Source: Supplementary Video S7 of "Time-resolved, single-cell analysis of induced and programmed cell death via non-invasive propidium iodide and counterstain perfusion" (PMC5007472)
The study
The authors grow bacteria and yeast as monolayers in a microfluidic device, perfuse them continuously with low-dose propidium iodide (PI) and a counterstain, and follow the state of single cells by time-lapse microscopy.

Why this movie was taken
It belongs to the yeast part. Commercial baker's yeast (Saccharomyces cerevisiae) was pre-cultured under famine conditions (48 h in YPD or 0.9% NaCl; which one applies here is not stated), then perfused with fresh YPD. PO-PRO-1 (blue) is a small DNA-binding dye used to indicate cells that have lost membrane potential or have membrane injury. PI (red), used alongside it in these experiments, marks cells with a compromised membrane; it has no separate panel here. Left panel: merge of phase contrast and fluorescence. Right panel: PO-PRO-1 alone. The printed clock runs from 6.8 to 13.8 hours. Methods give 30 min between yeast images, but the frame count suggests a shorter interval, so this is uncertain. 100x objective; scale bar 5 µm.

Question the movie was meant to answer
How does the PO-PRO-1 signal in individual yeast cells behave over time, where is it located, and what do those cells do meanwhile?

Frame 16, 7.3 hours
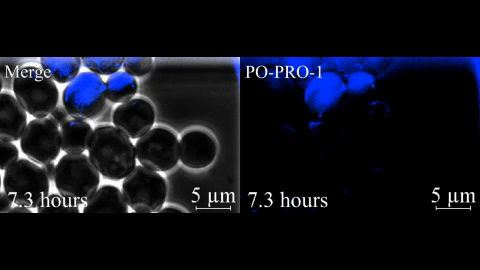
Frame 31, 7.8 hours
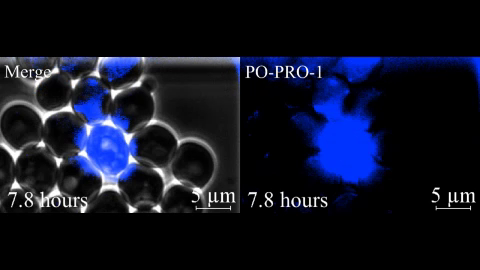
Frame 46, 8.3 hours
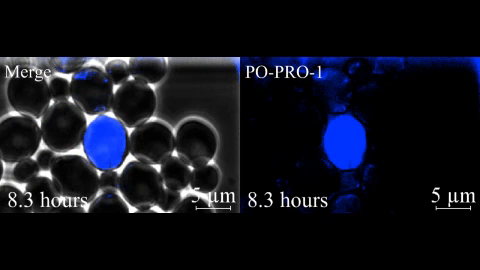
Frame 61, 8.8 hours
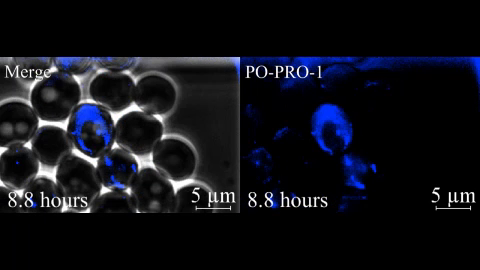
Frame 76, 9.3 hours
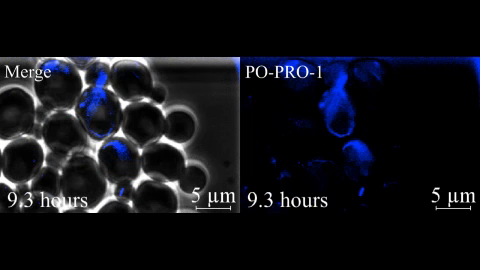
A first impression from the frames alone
A cell fills with PO-PRO-1 and turns phase-pale, then appears phase-dark again and loses much of the dye. Seen: at 7.8 h the oval cell is saturated with dye and paler than its neighbours. At 8.3 h a similar oval cell in the same place is saturated but phase-dark. At 8.8 h a similar cell keeps a cap and arms of dye around a dye-poor interior. Established: loss of phase darkness usually means loss of cytoplasmic density and is commonly read as death. Inference: if this is one cell, its barrier failed and resealed, and it re-concentrated its cytoplasm within about half an hour. That would be a near-lethal state it came back from. The weak point is identity across half-hour steps in a moving layer.

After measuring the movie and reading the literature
Yeast cell pales, fills with dye, recovers
One yeast cell filled completely with a dye that healthy cells keep out and looked paler in one image, as dying yeast can; half an hour later it was dark again, and it then lost most of the dye and appeared to bud, a recovery the paper already reports apart from the brief pale look.

Three limits come first. The pallor rests on one still of one cell; PI, focus and dry mass cannot be tested from this file; and the recovery itself is already in the source paper.

The large oval yeast cell is free of PO-PRO-1 at 7.3 h, filled at 7.8 and 8.3 h, and partly cleared at 8.8 h. Mean dye signal runs 0, 254, 254, 141, 98, 64 from 7.3 to 9.8 h, at half-hour steps.

The pallor at 7.8 h is there, but narrower than described. Bright vacuoles make the cell's centre equally pale or paler at 8.8-9.8 h. What is peculiar to 7.8 h is the peripheral cytoplasm: grey 29.7, against 13.9-20.1 in the cell at other times and 9.4-21.6 in 31 neighbour measurements. At 8.3 h the display is as saturated but the cytoplasm is dark, so overlay is not the cause. Focus varies between stills; six of six neighbours measured at 7.8 h do not brighten, though a tilt of this cell alone remains possible. One edge rule shows a 20% dip in area, but the printed figure shows about 10% with no regain at 8.3 h, so I do not claim a size change. A second dye-loaded cell lost dye without paling.

Between 7.8 and 8.3 h, five of six neighbours move under 10 px, so identity is good there. The step to 8.8 h has more rearrangement and relies on size and dye. The authors print the same stills as one cell.

The interpretation is partly supported. Dye entry, clearing and apparent budding speak for survival. Resealing and re-concentrated cytoplasm are untested: dye may enter on depolarisation or when export stops, and phase darkness is not dry mass. Darkening is not proof of life, since in Video S6 a PI-positive cell darkens as it collapses. In Fig. S10b a dye-filled, pale cell is PI-positive an hour later. None of the movies opened repeats the event; only two of the four could.

Fig. 5e, the Video S7 legend and the text report this cell's dye uptake, absent PI, dye loss and budding; Fig. 6e shows another recovered cell. The pallor is unremarked in passages read. Yeast shrink on dying with PI entry (PMC8689514), and reseal imposed wounds (PMC10950784). What remains is a hint, in one cell, that a death-like look can reverse. Minute-scale imaging with PI, unsaturated dye and quantitative phase would decide.

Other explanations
1. Focus change or local tilt, about 0.25. For: vacuoles are sharp in many cells at 7.8, 8.8, 9.8 h and smooth at 8.3 and 9.3 h. Against: 6 of 6 neighbours measured at 7.8 h keep ordinary cytoplasm grey. A tilt or lift of this cell alone escapes that control.
2. Different cells, about 0.15. For: moving layer, half-hour gaps, other cells carry dye. Against: neighbour arrangement, size and dye; weakest at 8.3-8.8 h.
3. Blue overlay makes the pallor, below 0.05. Against: 8.3 h is equally saturated but dark, and neighbours under the glow stay normal.
4. Death, with re-darkening as collapse, about 0.1. For: in S6 a PI-positive cell falls from grey 68 to 32 on collapse and stays dead. Against: the target is not smaller after darkening than at 7.8 h, a dye-bearing bud-like cell adjoins it at 9.3 h, and the paper states PI absent.
5. Depolarisation or halted dye export rather than a breach: explains the dye, not the pallor; not separable here.
6. Swollen or rearranged vacuoles, part of the 7.3 and 9.8 h pallor: explains the core, less well the periphery at 7.8 h.

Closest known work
PMC5007472 (source, opened) is nearest: same cell, dye uptake, loss and recovery. Left as new: only the unremarked transient pallor at one still.
PMC8689514 (opened, passages): stationary-phase yeast shrink 25-28% as PI enters. Same: change of the cell body with dye entry. Differs: linked to death; passages read give no reversal.
PMC10950784 (opened, passages): SDS wounds to yeast plasma membrane reseal with calcium and cells survive. Differs: imposed damage, no optical density.
PMC12975127 (opened, passages): laser wounds in yeast; repair over tens of minutes, model of resumed growth. Differs: trigger and readout.
PMC10310692 (opened, passages): electroporated yeast; bulk turbidity, size recovery not detected within 30 min.
PMC6170572, PMC5655817 (search openings only): animal-cell anastasis.

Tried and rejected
Blue overlay as cause: rejected by the 8.3 h still. Whole-cell grey as measure: rejected, vacuoles dominate. Reversible shrinkage: dropped, because it depends on the edge rule and printed Fig. 5e shows no regain at 8.3 h. Re-darkening as proof of recovery: rejected, an S6 corpse darkens too. Repeat of the pallor in the second dye-loaded cell: absent. Repeats in other movies: none. PI hidden in the merge: no red excess. Literature searches for unprovoked reversible permeability in yeast: no direct match among openly licensed abstracts.

